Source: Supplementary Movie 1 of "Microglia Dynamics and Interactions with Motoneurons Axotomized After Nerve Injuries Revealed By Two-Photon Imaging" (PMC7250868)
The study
The authors cut the sciatic nerve on one side in adult mice, later prepare living 350 µm transverse spinal cord slices, and film microglia by two-photon microscopy to learn how they behave near motoneurons whose axons were cut.

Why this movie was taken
It is the low-magnification overview of the slice preparation, showing a whole field of view in the ventral horn on the same side as the nerve injury, 3 days after the cut. Microglia express GFP from the Cx3cr1 locus, shown in white; motoneurons are not shown. Slices are imaged through the cut surface with a 25x water immersion objective, with bath flow stopped. Z-stacks (1.5 µm steps) were taken about every 30.4 s for 21 min 29 s. Scale bar 40 µm. The printed clock, which runs from 0 to 42 s, does not match this stated time and seems to advance one second per captured frame; a colour bar at lower right marks time.

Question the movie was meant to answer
What do microglia in the injured-side ventral horn look like, and how do their cell bodies and processes behave over time?

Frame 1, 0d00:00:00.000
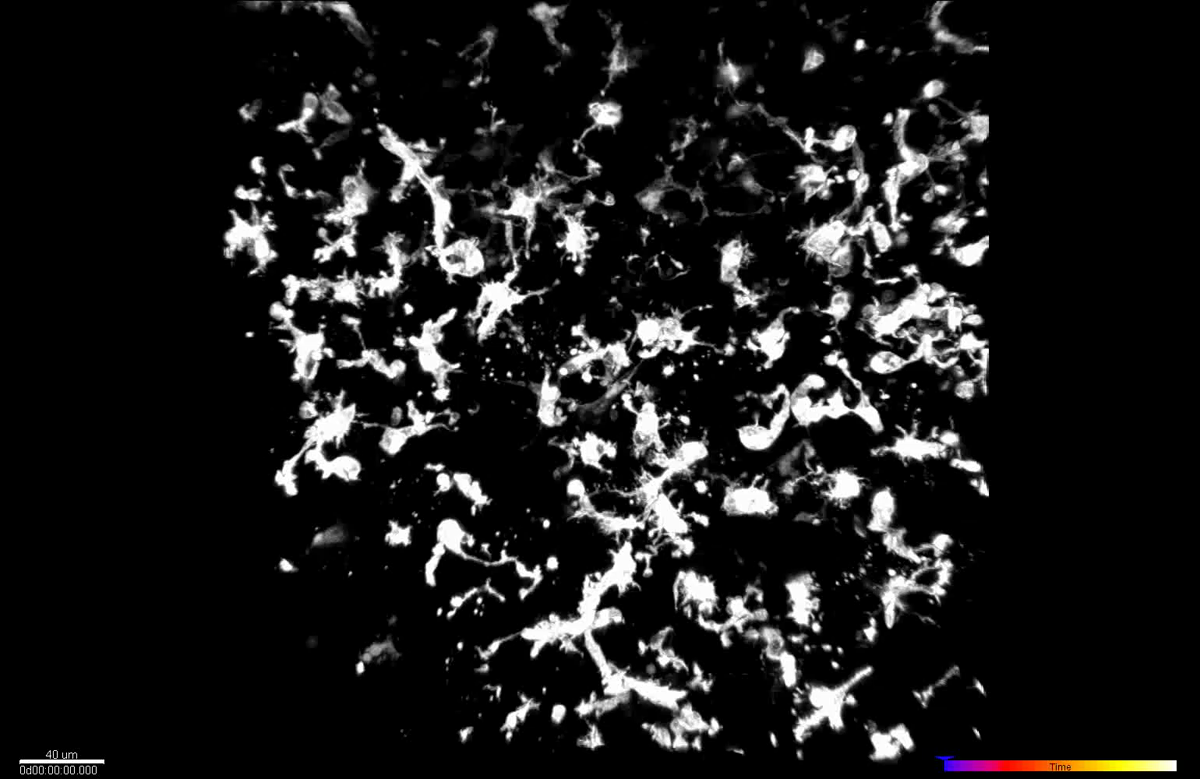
The system is the microglial population of the ventral horn, the resident immune cells of the spinal grey matter, here reporting Cx3cr1 promoter activity through GFP. In healthy cord, microglia keep small, evenly spaced cell bodies and survey the tissue with fine branched processes. ATP and ADP acting on P2Y12 steer processes toward damage, whereas baseline surveillance does not need P2Y12 (PMC5783715). After sciatic nerve cut, motoneurons raise CSF1, and deleting it from them abolishes microglial shape change and migration onto injured cell bodies (PMC9265514). The movie probes how these cells behave 3 days after the cut.

The microglia already look reactive. Many have swollen or elongated bodies with stout, short processes edged by spiky filopodia, unlike the long, thin branches of the control cell in a companion recording. Some end in bulbs or curl around unlabelled spaces, a shape that suggests wrapping or phagocytosis. Cells lie close together and several appear joined in chains, though projecting the stack exaggerates crowding and contact. The larger dark gaps may hold motoneuron bodies, but these are unlabelled. Small round GFP-positive bodies between cells could be process tips or cell fragments.

Slicing also damages tissue and releases ATP, so this frame cannot separate nerve injury from slice injury. A single time point cannot show which cells are moving.

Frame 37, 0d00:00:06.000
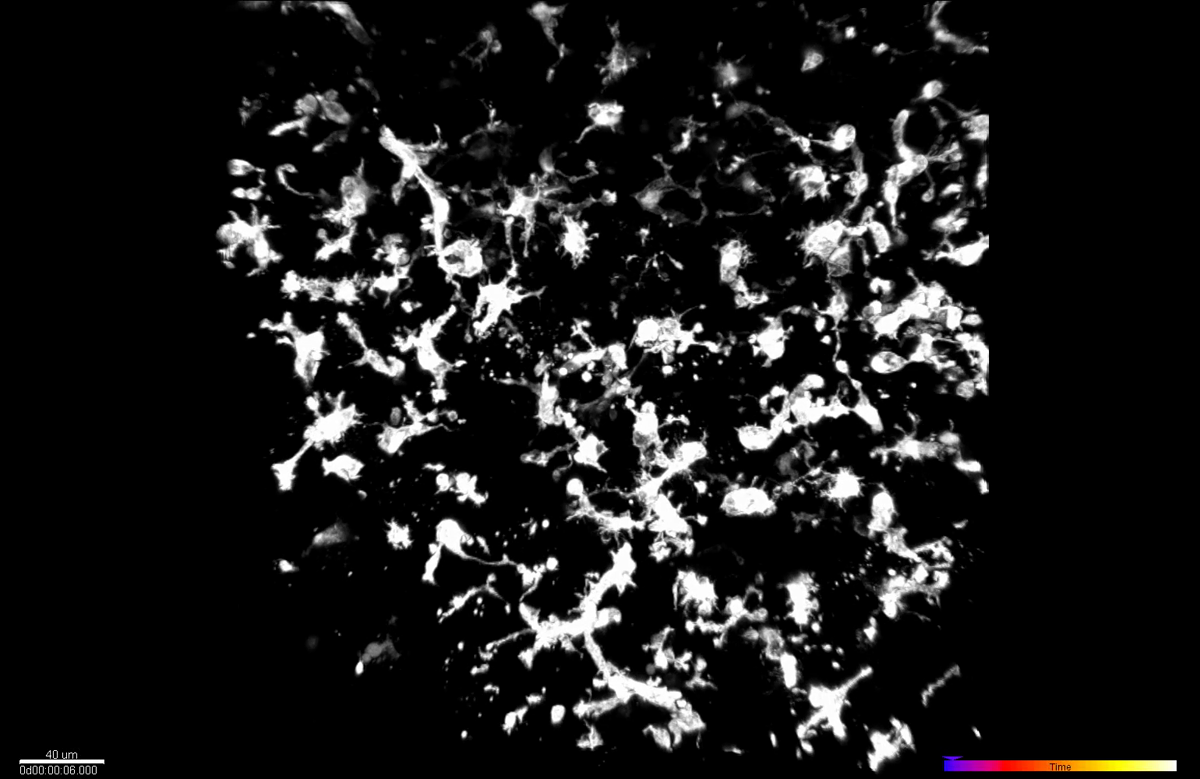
The microglia remodel their edges rapidly while most cell bodies hold position, so over this interval, about three minutes by the stated acquisition rate, they are probing locally rather than migrating. One large branched cell broadens at the base of its long thin side process, which keeps its full reach, then sends a new process from the broadened edge until it nearly meets a bulb-tipped branch of its neighbour. Beside a nearby compact cell, an arm first curls, then lengthens by roughly 15 µm. In the central chain, a finger reaches up toward the next cell and then loses its connection again. Elsewhere, a spiky cell replaces some fine filopodia with blunt lobes, so at least some links in the first frame were temporary contacts or overlaps.

Such fast exchange of protrusions probably reflects actin assembly and disassembly; in other slices, blocking actin polymerization stops microglial filopodia from extending and retracting (PMC7982483). Extensions point in different directions, which argues against one strong ATP source drawing the whole population, though weaker local cues from injured neurons or the cut surface remain possible. The curled and ring-like cells largely persist, but no engulfment is visible.

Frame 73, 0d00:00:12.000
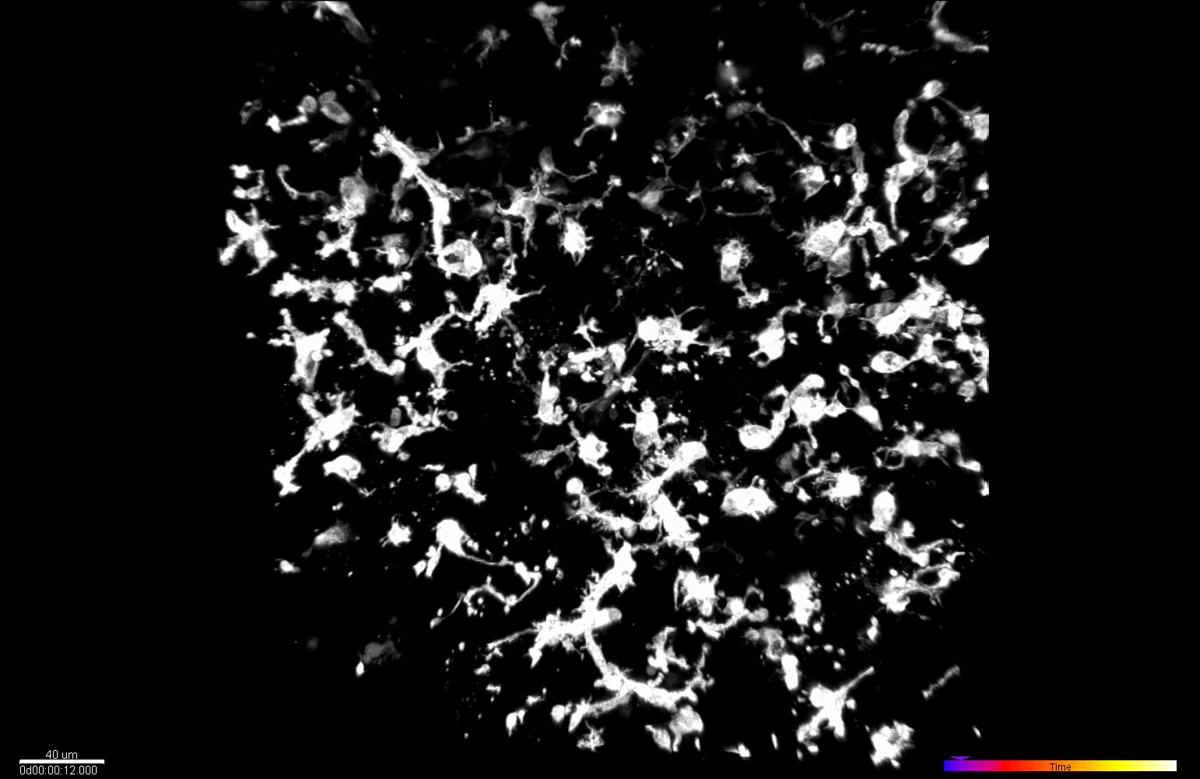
The microglia keep redistributing their processes around largely stationary bodies, and the movements are now clearly directional in individual cells. A crescent-shaped cell lengthens one arm by roughly 9 µm in about two minutes, until it seems to meet a spiky neighbour. This burst is faster than the average of 1 to 1.7 µm per minute measured for processes drawn by ATP in mouse brain slices (PMC10929239), though a peak is not an average. Touching in a projection does not prove membrane contact.

Other cells withdraw at the same time. A cell near the centre thins its long side process, loses it, then pushes out on its upper side. The large branched cell below retracts its upward branch within about a minute, while a straight arm comes to bridge its upper end and the central chain. The bulb-tipped process it had approached meets a beaded process instead, tip to tip, and they stay joined. Such trading of one protrusion for another could reflect a limited pool of actin and membrane, or changing local cues.

One thin loop around an unlabelled space opens, while a thicker ring persists, so some apparent wrapping is transient. Contacts form and break without obvious convergence on one target.

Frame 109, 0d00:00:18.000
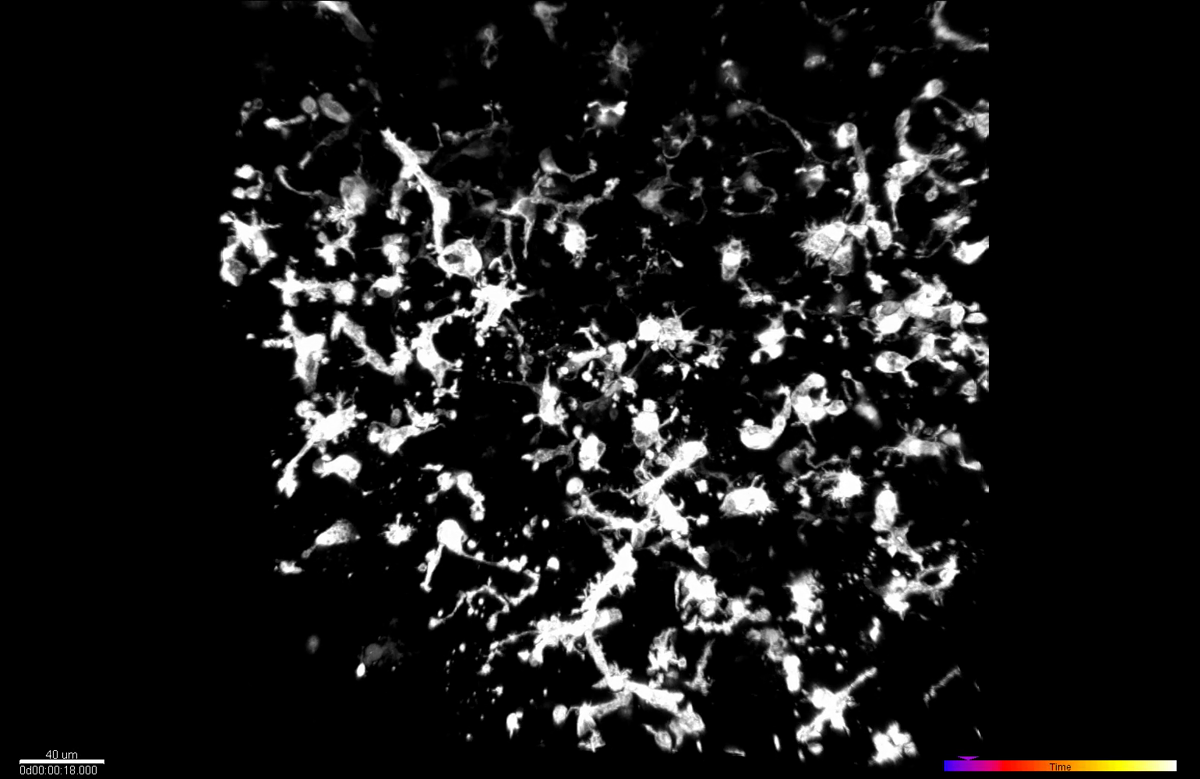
The microglia keep probing around largely stationary bodies, and several now form rounded swellings at their edges. A star-shaped cell at the edge of the group balloons one arm early in the interval, narrows it, then swells it again into a larger, paler-centred lobe. Below the central chain, a process tip opens into a pale bulb about 10 µm across and flattens into a cup about a minute later. These could be vacuoles, macropinosomes or cups around unlabelled material. In other work, microglia near axotomized motoneurons extend processes that end in phagocytic cups during the first week (PMC9265514), but with no cargo labelled here, engulfment remains a guess.

The crescent-shaped cell does not hold a steady contact: its link to the spiky neighbour breaks for about a minute, then re-forms, which suggests repeated touching rather than firm adhesion. The tip-to-tip junction below holds throughout. Nearby, a stout cell narrows one arm to a stalk while budding knobs on its other side, and an elongated cell sends out a fine sideways process.

Knobs and swellings probably reflect local remodelling of actin and membrane. They fit a reactive state, but slice stress could also produce them. The changes still show no shared direction.

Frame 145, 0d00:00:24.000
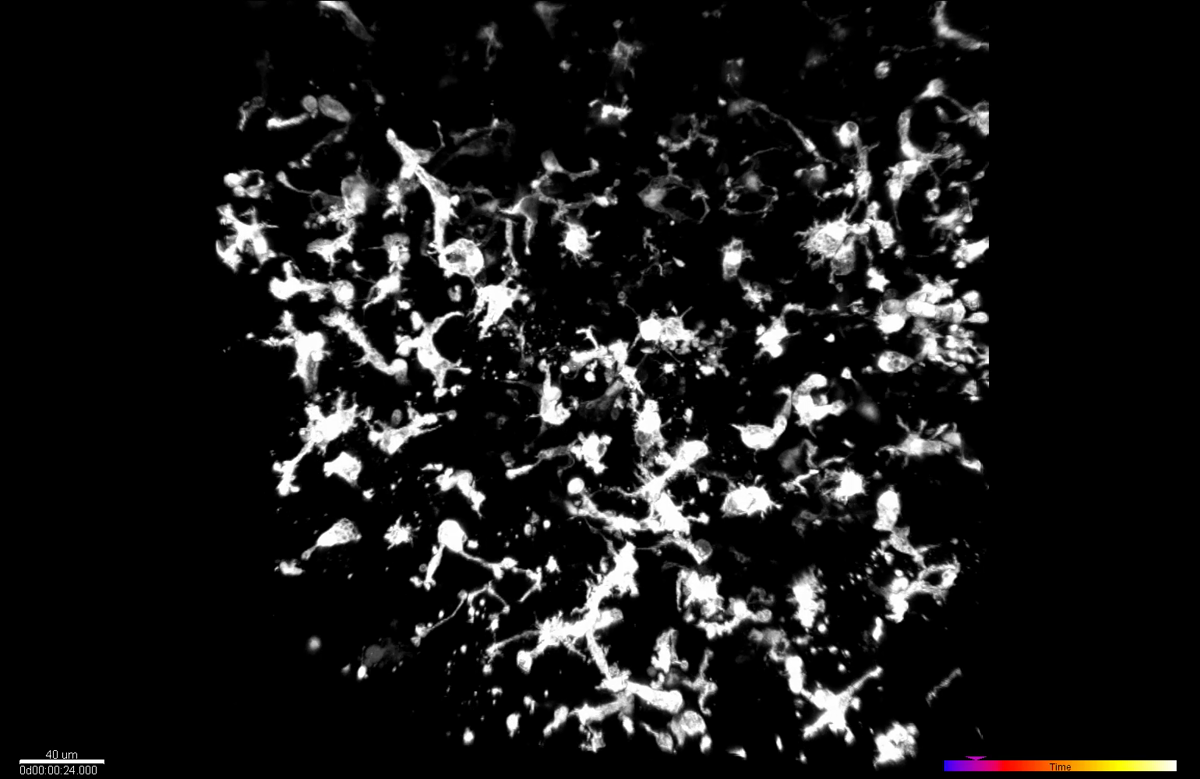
The microglia reverse several earlier protrusions while building others, so much of their reach appears exploratory. The crescent-shaped cell withdraws the beaded arm, leaving a clear gap from its spiky neighbour, which supports a transient encounter. That neighbour becomes more compact. The star-shaped cell at the group's edge no longer shows a distinct pale-centred lobe, which favours a short-lived protrusion or cup over a stable phagosome, although a shift in depth could also hide it.

Other cells extend: below the crescent cell, a beaded, branched process thins and straightens as its tip advances by roughly 10 µm. In the centre, a new arm appears to bridge two neighbours into a chain. A knobbed cell nearby gathers its bulbs into a broader lobe, so bulbs need not mean fragmentation.

Actin turnover and membrane recycling probably let these cells swap shapes within minutes. Most bodies stay in place, and the thick ring-shaped cell persists around its dim centre, so fast edges coexist with some durable forms.

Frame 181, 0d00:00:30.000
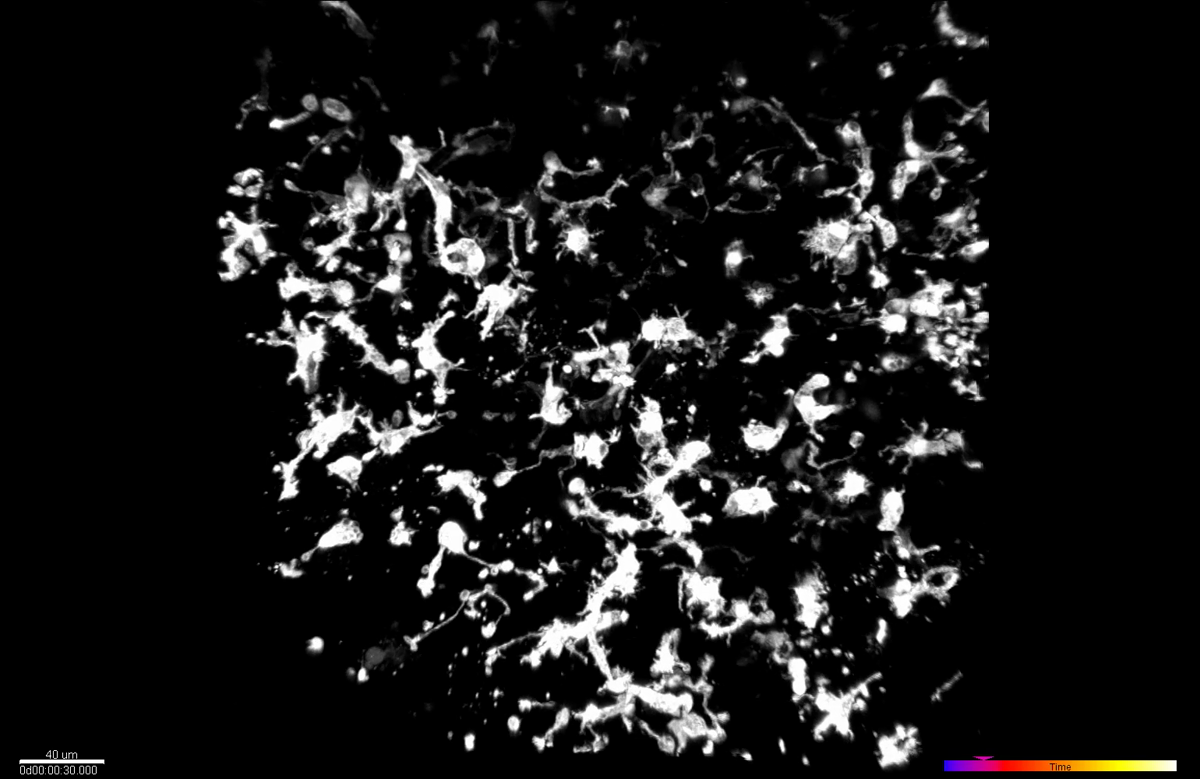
The microglia keep breaking contacts and reshaping single processes, so the population still surveys without assembling into a stable network. The new bridge between two central cells withdraws within about two minutes, leaving a gap. To one side of them, the curved arm between two bodies fades but still joins them; that whole side of the field is dimming, so the slice is probably drifting in depth there, and the fading is not clear retraction.

Outgrowth continues elsewhere. An arm passing beside a compact cell near the centre reaches about 10 µm farther in under two minutes, its end ballooning into a pale-centred bulb on a thin stalk, then draws back a few micrometres. Below the round-bodied branched cell, the beaded process advances several micrometres more before its tip settles, while a side branch lengthens and arches around a few small GFP-positive bodies. The arch might follow an unlabelled surface, but could simply be a bending, exploring process. Pale-centred tips on thin stalks resemble the phagocytic cups described near axotomized motoneurons, but local actin activity or cytoplasm flowing along the process could also swell them.

Most bodies remain in place and the thick ring persists. Neither directed migration nor completed engulfment is evident.

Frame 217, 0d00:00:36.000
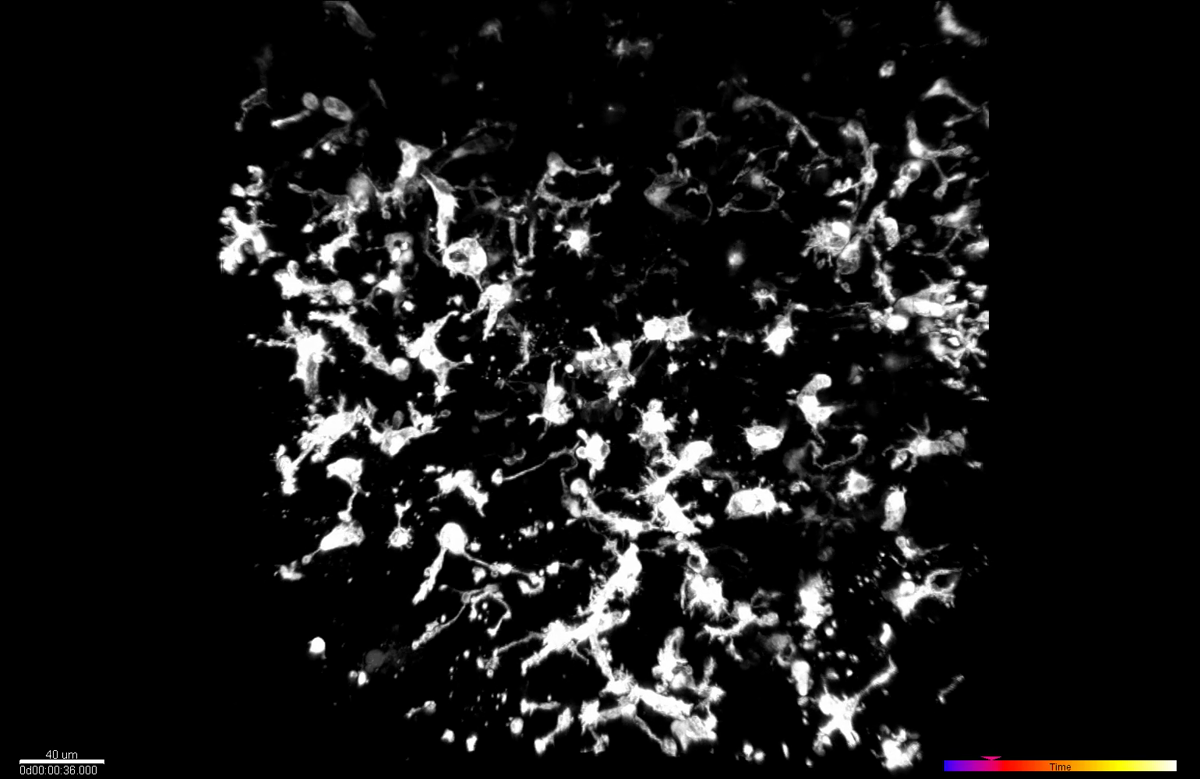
The microglia are still trading contacts: some links fade while new ones form, and most bodies stay put. Beside the central chain, the dim curved arm that still joined two bodies disappears, leaving each compact and isolated, although it blurs in place on the dimming side of the field, so drift in depth may explain the loss. Toward the opposite side of the group, two previously separate cells become joined by a thread that appears between them and thickens within about two minutes. Both bodies keep their brightness, so this is probably real outgrowth.

The chain's lower process changes form quickly. Its tip first spreads into a broad, paler lobe, then narrows within about two minutes into a thin curl near the spiky cell below. This could be a lamellipodium-like sheet folding back, or a macropinocytic or phagocytic cup, but uptake is not shown.

The long, bulb-tipped process beside the compact cell persists, now straighter, and its hooked base runs toward the lobed chain cell below, so its owner is uncertain. The arch below the round-bodied cell also persists, with a smaller tip, while that cell's own bulb-tipped branch curls into a nearly closed hook. The thick ring persists, so it remains the best candidate for lasting enclosure.

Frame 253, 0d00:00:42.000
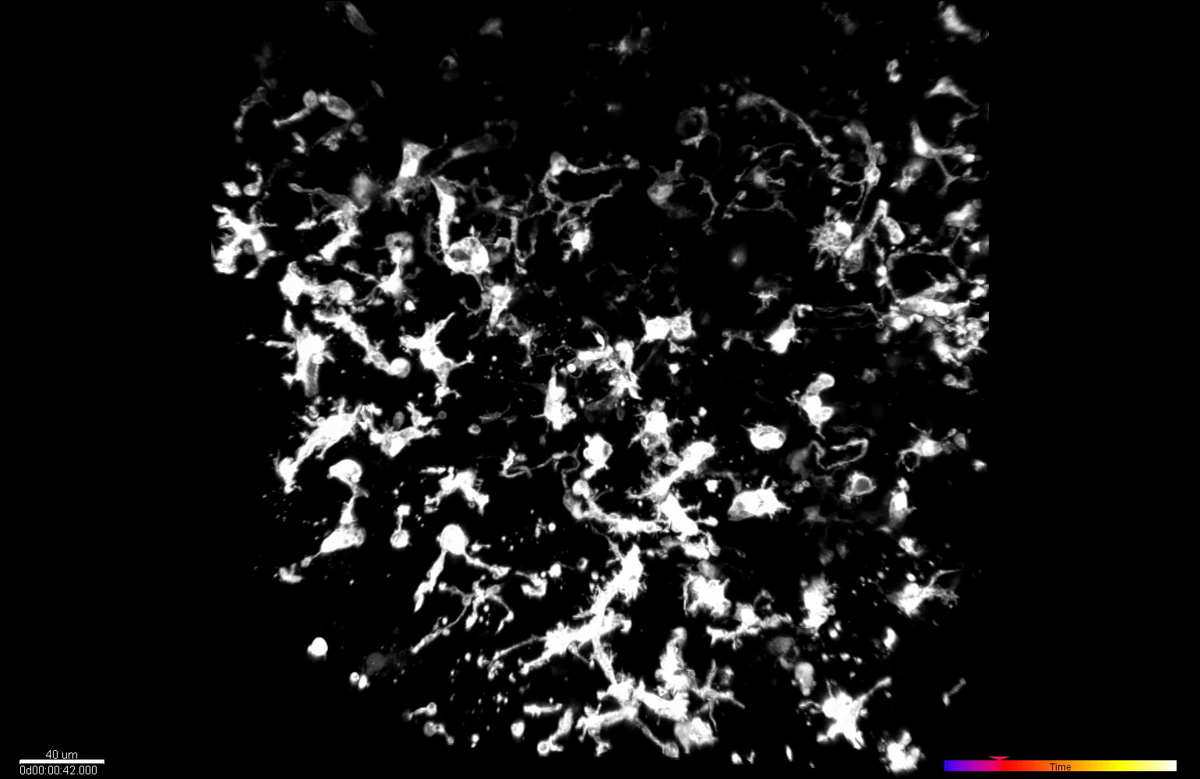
The microglia continue reshaping existing processes around mostly stationary bodies. The long process near the central chain abandons its swollen tip: the bulb opens, then becomes a smaller fork drawn back several micrometres, while the shaft bends. A gap opens between this process and the compact cell, and it appears continuous with the lobed chain cell below, which is probably its owner. The arm that recently joined two cells at the side of the group thickens and holds, so not every contact is fleeting.

On the dimming side of the field, a hooked process lengthens into a folded loop, and a nearby spiky cell becomes a smoother ring around a dark centre. A macropinosome, vacuole or phagocytic cup could look like this, but the whole cell fades as its centre darkens, so it is probably drifting out of the imaged depth. A small star-shaped cell elsewhere loses its spikes and rounds up while keeping a knob-tipped stalk, probably through filopodial actin disassembly.

The thick ring outlasts these changes. Over the roughly 21-minute recording, these reactive-looking cells therefore combine motile edges with stable positions, though slice injury may contribute.

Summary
Microglia survey tissue by growing and withdrawing actin-based processes, and in other studies purines acting on P2Y12 redirect them toward damage. Cut motoneurons are known to raise CSF1, which drives microglia onto their cell bodies (PMC9265514). At clock 0 the cells already look reactive, with thick bodies, stubby arms and spiky or bulbous edges. Taking one clock second as about 30 s, a crescent-shaped cell reaches a spiky neighbour by 10 s (about 5 min), loses and regains contact between 14 and 18 s, and has withdrawn by 24 s (about 12 min). Two thin processes below meet tip to tip at about 9 s and part at about 23 s. A new bridge between two central cells forms by 22 s and is gone by 30 s, while two cells elsewhere become linked by an arm from about 33 s, which lasts to the end. Process tips repeatedly balloon with pale centres and collapse. Most bodies stay in place: net shifts are typically about 5 µm, partly tissue movement. One thick ring-shaped cell persists throughout. Some cells dim at one side of the field while others brighten at the opposite side, probably because the slice drifted in depth, so the apparent break-up of one chain joined at 0 is not clearly retraction.

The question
The movie answers the question partly. It clearly shows what the microglia look like: crowded, thickened and diverse, including elongated, lobed, spiky and ring-like cells (clock 0). It also shows their behaviour: processes remodel within minutes around mostly stationary bodies, with contacts forming and breaking (10, 14, 23, 24, 30 and 33 s). Sustained migration or gathering on one target is not evident, though 21 minutes could miss slow migration. The movie cannot show that nerve injury causes these behaviours, because it has no uninjured side and slicing also activates microglia. A companion control recording shows a cell with long, thin branches, but it too has some bulb-shaped tips, so bulbs alone do not mark injury. With motoneurons unlabelled, wrapping and engulfment remain unproven.

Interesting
First, the thick ring-shaped cell, almost 20 µm across, lasts from 0 to 42 s. It could enclose a neuronal fragment or a large vacuole; activated cells in a companion recording carry round, dark-centred compartments that its legend calls phagosomes. I am confident that it persists, but unsure what it contains. Labelled motoneurons with a lysosomal or phosphatidylserine probe, examined in single optical planes, would test this.

Second, process tips open into pale-centred bulbs or cups and collapse within a minute or two, and the lower process of the central chain does so repeatedly (14, 24, 32 and 36 s). These may be phagocytic cups, which are described near axotomized motoneurons in the first week after injury (PMC9265514), or empty macropinocytic probing. Confidence in the shape changes is high, in uptake low. An actin reporter with labelled cargo would help.

Third, contacts last very different times: the crescent-shaped cell touches, parts and touches again within minutes (10 to 23 s), two tips stay together for about 6 min, and one link persists to the end. This argues against simple contact repulsion on every touch, though chance overlap in the projection remains possible. Confidence is low. Two-colour mosaic labelling, with retraction rates compared after contact and without it, would distinguish them.

